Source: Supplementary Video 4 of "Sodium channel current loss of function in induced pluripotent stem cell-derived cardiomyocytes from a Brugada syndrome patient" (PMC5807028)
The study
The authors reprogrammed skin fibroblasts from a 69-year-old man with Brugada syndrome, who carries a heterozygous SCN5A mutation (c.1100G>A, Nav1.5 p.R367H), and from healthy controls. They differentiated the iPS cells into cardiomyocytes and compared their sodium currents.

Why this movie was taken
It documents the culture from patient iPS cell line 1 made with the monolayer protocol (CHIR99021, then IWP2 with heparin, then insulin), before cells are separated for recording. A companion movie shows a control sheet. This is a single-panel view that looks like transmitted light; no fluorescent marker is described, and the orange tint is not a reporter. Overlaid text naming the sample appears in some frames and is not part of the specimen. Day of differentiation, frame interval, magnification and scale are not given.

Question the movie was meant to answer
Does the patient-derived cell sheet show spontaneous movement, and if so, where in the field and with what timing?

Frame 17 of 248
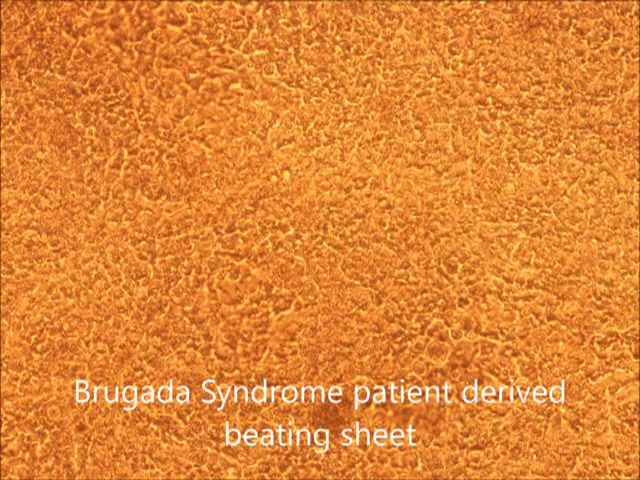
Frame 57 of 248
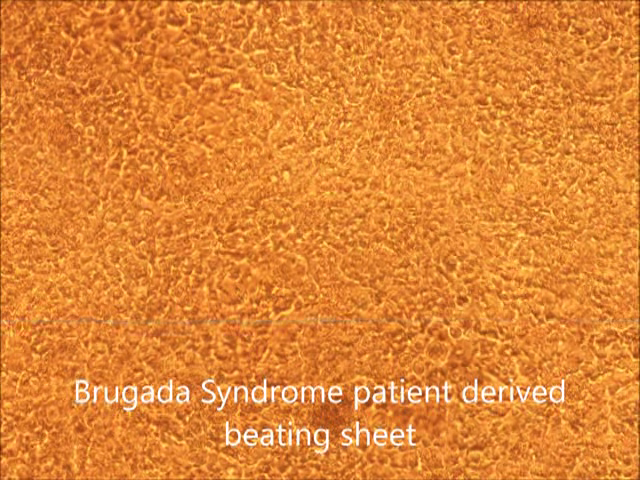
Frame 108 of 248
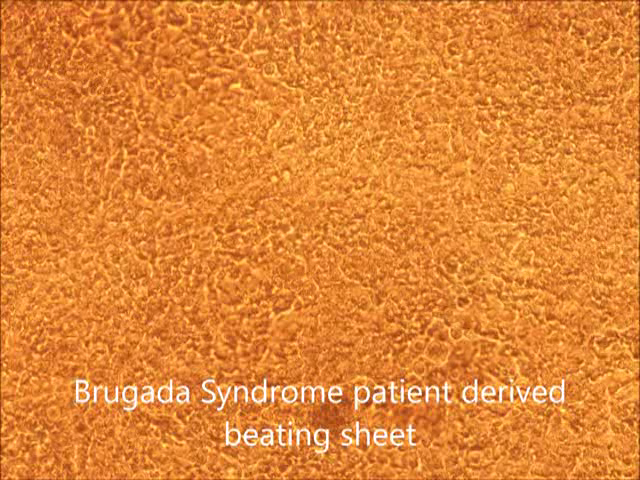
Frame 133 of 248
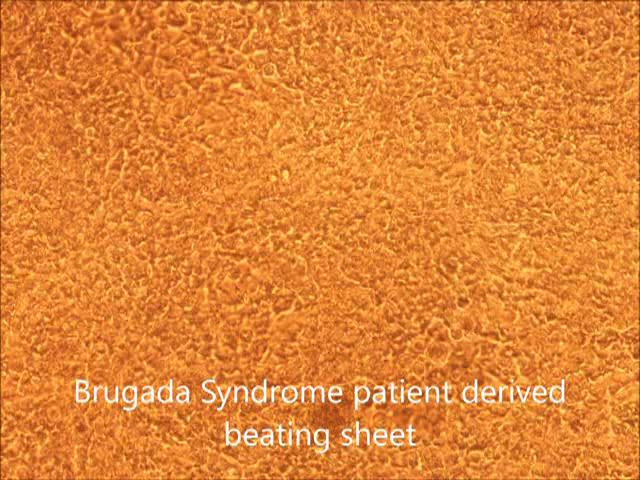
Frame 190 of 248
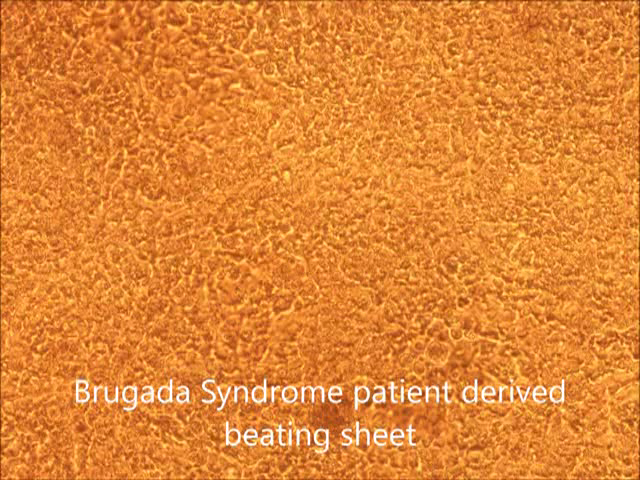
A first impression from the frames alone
The most mobile cells appear to be stretched on each beat while quieter regions shorten. Across strokes the pit moves about 3 to 3.5 pixels toward the lower right, and the curved border left of the lower centre moves about 1 pixel the opposite way. My notes estimated roughly 5% local expansion around the right-central patch and about 3% shrinkage at the upper centre and left of the lower centre. If the displaced state is contraction, the largest movement marks a compliant or weakly contracting patch pulled by active neighbours. Scoring beating by peak displacement, or picking cells there for recording, could then select the wrong cells. A patch of non-cardiac cells, a thin or loosely attached area, or late-activated cardiomyocytes would all look like this.

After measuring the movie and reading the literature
Most stretched heart cells lie beside fastest movers
In one beating sheet of patient heart cells a strip swells by up to about 7% in area on each of 15 beats while areas around it shrink; the fast-moving patch next to it is stretched only mildly overall, and the cells that are stretched most are not the ones that move furthest.

No calcium, force or staining accompanies this movie, so which cells contract cannot be tested directly. What can be measured is how the sheet deforms. It beats about fifteen times, once every ~16.6 file frames, with only about three camera images per beat.

Each beat deforms the sheet in the same mosaic. A right-central band gains about 7% in area at peak, up to 9-10% locally, while areas above, beside and below it lose 3-4.5%. The signs hold in 15 of 15 beats, resting images differ by only 0.33% SD, and an injected expansion is recovered slightly low. Sharpness changes equally in expanding and shrinking areas. The reader's expanding and shrinking regions are real.

The title is half right. The fast-moving zone as a whole is mildly stretched, by 2.4-2.8% at full displacement and positive in 15 of 15 beats. But it is not where the stretch is greatest: the most stretched point lies 33-119 pixels from the most mobile one in 15 of 15 beats, and only 15 of 61 fast-moving grid points lie in the strongly expanding band. At the mobility peak the area change is under 2% in 13 of 15 beats; this number rises to about 3% with the widest tracking window, while the offset remains. The dark pit is not stretched. It shortens by 1-2% while the rest of the field relaxes, in 14 of 14 beats sampled.

The best account is uneven contraction in a continuous attached sheet: shortening areas pull open a weaker or softer band and carry the patch at its edge. Area gains and losses cancel, and the band as a whole never shortens below rest in the sampled images, which argues against late-activated cells there. That the displaced state is contraction is inferred from a quicker rise than return; similar dwell times and the size of the expansion leave reversed polarity possible.

The control sheet has a stable mosaic too, but its mobility peak shortens in 11 of 12 displaced images. With one field per line, this says nothing about the mutation.

The source paper uses the movie only to document the sheet and reports no motion analysis in the passages and figures seen. Its monolayers were dispersed whole with trypsin. Tensile strain beside a contraction centre has been measured (PMC6895104), and stretching of weaker cells by stronger neighbours has been modelled (PMC9299844). This is a clean further example of known mechanics, with one practical caution: in this field, peak displacement does not map local contraction.

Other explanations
(1) Polarity reversed, so the band is a strongly contracting strip (about 15%). For: largest strain in the field, similar dwell at rest and peak. Against: quick departure and slow tail-like return. Needs calcium or a faster recording.
(2) Late-activated cardiomyocytes in the band (about 8%). Against: the band never averages below rest in any sampled image of 15 beats. Not excluded: a short late contraction between camera images. The pit alone does shorten late (14 of 14 beats sampled), fitting delayed activity or relaxation there, or recoil.
(3) Non-cardiac, thin or loosely attached patch: a possible cause of the favoured stretch, not separable without staining.
(4) Out-of-plane movement or focus (about 5%). Against: sharpness ratio 0.96 in band and shrinking areas alike, correlation with divergence -0.11. No direct height measurement.
(5) Frame blending, compression or caption (under 2%). Against: rest noise 0.33%, 15 of 15 sign agreement, caption excluded.

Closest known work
Nearest, PMC6895104 (opened): image correlation on a beating cardiomyocyte tissue measures compressive strain at the contraction centre with tensile strain on either side. Same: the measured pattern. Differs: one centre; in the passages read, no comparison of mobility peak with stretch peak.
PMC9299844 (opened): hiPSC-cardiomyocyte monolayers on rigid glass or plastic move heterogeneously despite homogeneous action potentials; its 1D model has high-calcium cells shortening while lower-calcium neighbours are stretched. Same: proposed mechanism. Differs: stretch is modelled; no measured divergence map in the passages read.
PMC7511828 (opened): motion vectors in hiPSC-cardiomyocyte sheets; suggests the central region may be passively stretched, from relaxation speed.
PMC8886216 (opened): videomicroscopy of beating cultures; the search for stretch or divergence found nothing relevant.
Left as new: only the per-beat offset between mobility and stretch peaks, in one field.

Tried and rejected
Single-period folding: 33% residual because beat timing drifts; replaced by ordering images on the motion loop and a drifting-phase fit. Rejected: window-size artefact for the map, focus change, blending, late shortening of the band as a whole. Withdrawn from my first draft: that the fastest cells 'change area very little' as a general statement. It holds only at the peak point with small windows; the fast zone is net stretched by 2.4-2.8%. A field-wide peak search failed in frame 4 (edge outlier) and put the peak at upper left in two beats, so a check restricts it to the right patch. Beating rate in seconds is not given because the frame rate is unknown.

